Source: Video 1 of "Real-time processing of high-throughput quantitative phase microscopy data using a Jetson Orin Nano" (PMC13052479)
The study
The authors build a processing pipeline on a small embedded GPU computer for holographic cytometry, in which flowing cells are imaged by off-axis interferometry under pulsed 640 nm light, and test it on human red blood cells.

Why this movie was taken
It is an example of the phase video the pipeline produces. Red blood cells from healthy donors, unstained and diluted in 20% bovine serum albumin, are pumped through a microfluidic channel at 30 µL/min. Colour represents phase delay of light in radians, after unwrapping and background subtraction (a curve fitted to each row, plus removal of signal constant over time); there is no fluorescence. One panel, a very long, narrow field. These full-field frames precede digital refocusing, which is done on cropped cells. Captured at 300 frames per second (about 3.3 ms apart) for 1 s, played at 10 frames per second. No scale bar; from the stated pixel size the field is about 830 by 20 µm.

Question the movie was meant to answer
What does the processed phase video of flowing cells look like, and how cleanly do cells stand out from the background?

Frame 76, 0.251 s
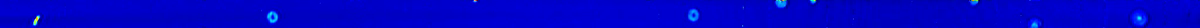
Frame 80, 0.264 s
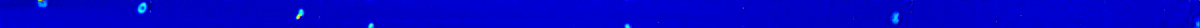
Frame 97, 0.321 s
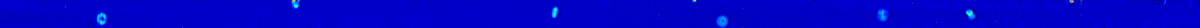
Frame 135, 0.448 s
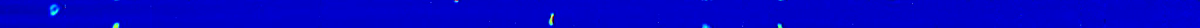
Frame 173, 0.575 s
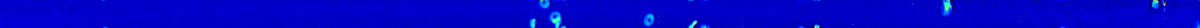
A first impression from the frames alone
Oblique cells mostly lean the same way on both sides of the channels. Seen: most elongated cells that are not exactly parallel to the flow lean in one rotational sense. Their entry-side end points toward the far end of the strip. This holds beside the wall nearest the close-up end (second channel, frames 35 and 188), beside the opposite wall (first channel, frame 214) and in mid-channel (frame 76). A few lean the other way (frames 13, 240 and one in 246). The dark flank beside cells in the close-up also tends to lie on one side. Known: in-plane shear reverses sign across the centreline of laminar channel flow, so shear-driven tilt should mirror from one half to the other. Inference: a common handedness argues against in-plane shear as the sole cause. It suggests astigmatism or anisotropic resolution from off-axis reconstruction, or a flow asymmetry common to all channels. If optical, it biases shape and orientation measurements; if real, it is an unexplained orientation bias. The notes gave the angle from the flow but not its sign.

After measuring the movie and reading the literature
Flowing red cells lean slightly one way
Elongated red cell images lean the same way in 253 of 403 cases, on both sides of their channels, but about half of the shape lean sits in the faint rim and changes smoothly along the camera field, as an imaging distortion would, and part of the rest is a slightly rotated chip.

First, what could not be tested: no raw interferograms, refocused crops or rotated-chip data are available, so the optical cause below is inferred, and the bead control argues against a permanent instrument astigmatism.

In-plane shear reverses across a channel, so a shear-driven tilt should mirror. The first reader saw elongated cells leaning one way on both sides. Counting all uncut objects confirms a modest bias: 253 of 403 lean '/', 118/199 on the left, 40/59 in the middle and 95/145 on the right.

The reference direction matters. Cells themselves drift about 1.7 degrees in the same sense, so the chip is slightly rotated. Against that direction 239 of 405 still lean '/', falling to 272 of 502 (p=0.067) with a tighter outline. The velocity profile is symmetric.

The lean has two parts. The first is a rim term: in 317 of 481 cells the faint rim is stretched '/' relative to the bright core. It declines smoothly from -0.56 px2 in the first channel to +0.19 in the tenth, is alike in round and elongated cells, and is steady in time. Parallel channels should not differ in this graded way for biological reasons, and the paper reports a strongly field-dependent focus (Fig. 5a). I infer a field-dependent imaging or reconstruction distortion. Against this, beads show no such term (90 of 170), although artificially sheared beads are detected. Beads were smaller, slower and in a different liquid and session. Beyond the tenth channel the trend is noisy.

The second is a core term, seen only in elongated cells (-0.334±0.085 against 0.011±0.056 in round ones), so it behaves like cell orientation. Chip rotation explains about a third of the overall core value; -0.131±0.057 remains, about 2.3 standard errors. It grows through the movie from nearly nothing in the first third, so chance or drift is possible.

A mirror part also exists: the right half leans more '/' (p=0.007, fading to 0.14 with a tighter outline), the sign that shear predicts and a known behaviour. The reader was therefore right that mirrored shear is not the sole cause, partly right on optics, and wrong to suspect a flow asymmetry in the velocity profile. The dark flank is inconsistent.

The paper reports only undirected eccentricity; all six figures and both supplement pages were opened. Nearest work, PMC5259727, describes tilt near walls without a common lean in the passages read. The remaining novelty is a caveat: signed orientation from unrefocused frames needs correction for chip rotation and a position-dependent rim stretch.

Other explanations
A. Rotation of the chip alone (about 8%): FOR, same sign as lean; core at x<500 is -0.108±0.084 v -0.065 predicted. AGAINST, 1.6 deg predicts -0.084 v -0.396 at the rim, and core lean is larger in the other zones (-0.288±0.114 v -0.085; -0.239±0.086 v -0.044).
B. Real common orientation bias as the main cause (about 17%): FOR, core lean is confined to elongated cells, does not differ by zone (p=0.39), exceeds rotation by 0.131±0.057, beads null. AGAINST, about half of the lean is a zone-dependent rim term; velocity profile symmetric; core lean absent in the first third (-0.035±0.098).
C. Purely mirrored shear: excluded as sole cause; common -0.377 exceeds mirror -0.158.
D. Uniform image shear (about 5%): k=-0.045 fits covariance by elongation bin but would tilt flow 2.6 deg (seen about 1.7) and cannot give a rim term that changes sign along the field.
E. Motion blur: about 2 px along the flow per 350 us pulse (calculation); it has almost no diagonal term. Rejected by inference.
F. Decoding or segmentation: same code finds no lean in beads. Unwrapping damage to high-phase cells is visible, but AR<1.3 cells carry the rim term too. Display chroma effects on larger cells are not fully excluded.

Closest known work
Nearest: PMC5259727 (opened in passages): holography of erythrocytes in a rectangular channel; edge-on cells near side walls tilt to the flow because of the velocity gradient. Same: tilt to the flow. Differs: viscoelastic medium; no common lean in the passages read.
PMC9576269 (opened in passages): cell alignment angle against lateral position in channel shear. Same: shear-set lean. Differs: larger cells, viscous medium; no common offset in the passages read.
PMC8465484 and PMC10419148, opened in passages: the same group's cytometer, channels 40 um wide and about 5.4 um high in the 2021 paper; no orientation bias in the passages read.
Left as new: only the measured common lean and its field-dependent rim term in this instrument, which is a technical caveat. Searches in checks found no report of it.

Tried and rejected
Permanent astigmatism seen in beads: null. One exception: bead core lean differs by zone (p=0.0045; x<500 -0.100±0.035, n=31), small and about a quarter or less of the red-cell value; its rim term is null.
Off-centre velocity peak: profile symmetric.
Rotation alone: too small.
Elongation-bin models: additive stretch and image shear both fit, so not decisive. The zero slope in a check mixes a rim term and a core term, so it does not by itself prove an additive stretch.
Upper v lower frame half: no difference (0.64 v 0.61).
Movie thirds: '/' fraction 0.57, 0.61, 0.70; the drift is in the core, not the rim, unexplained.

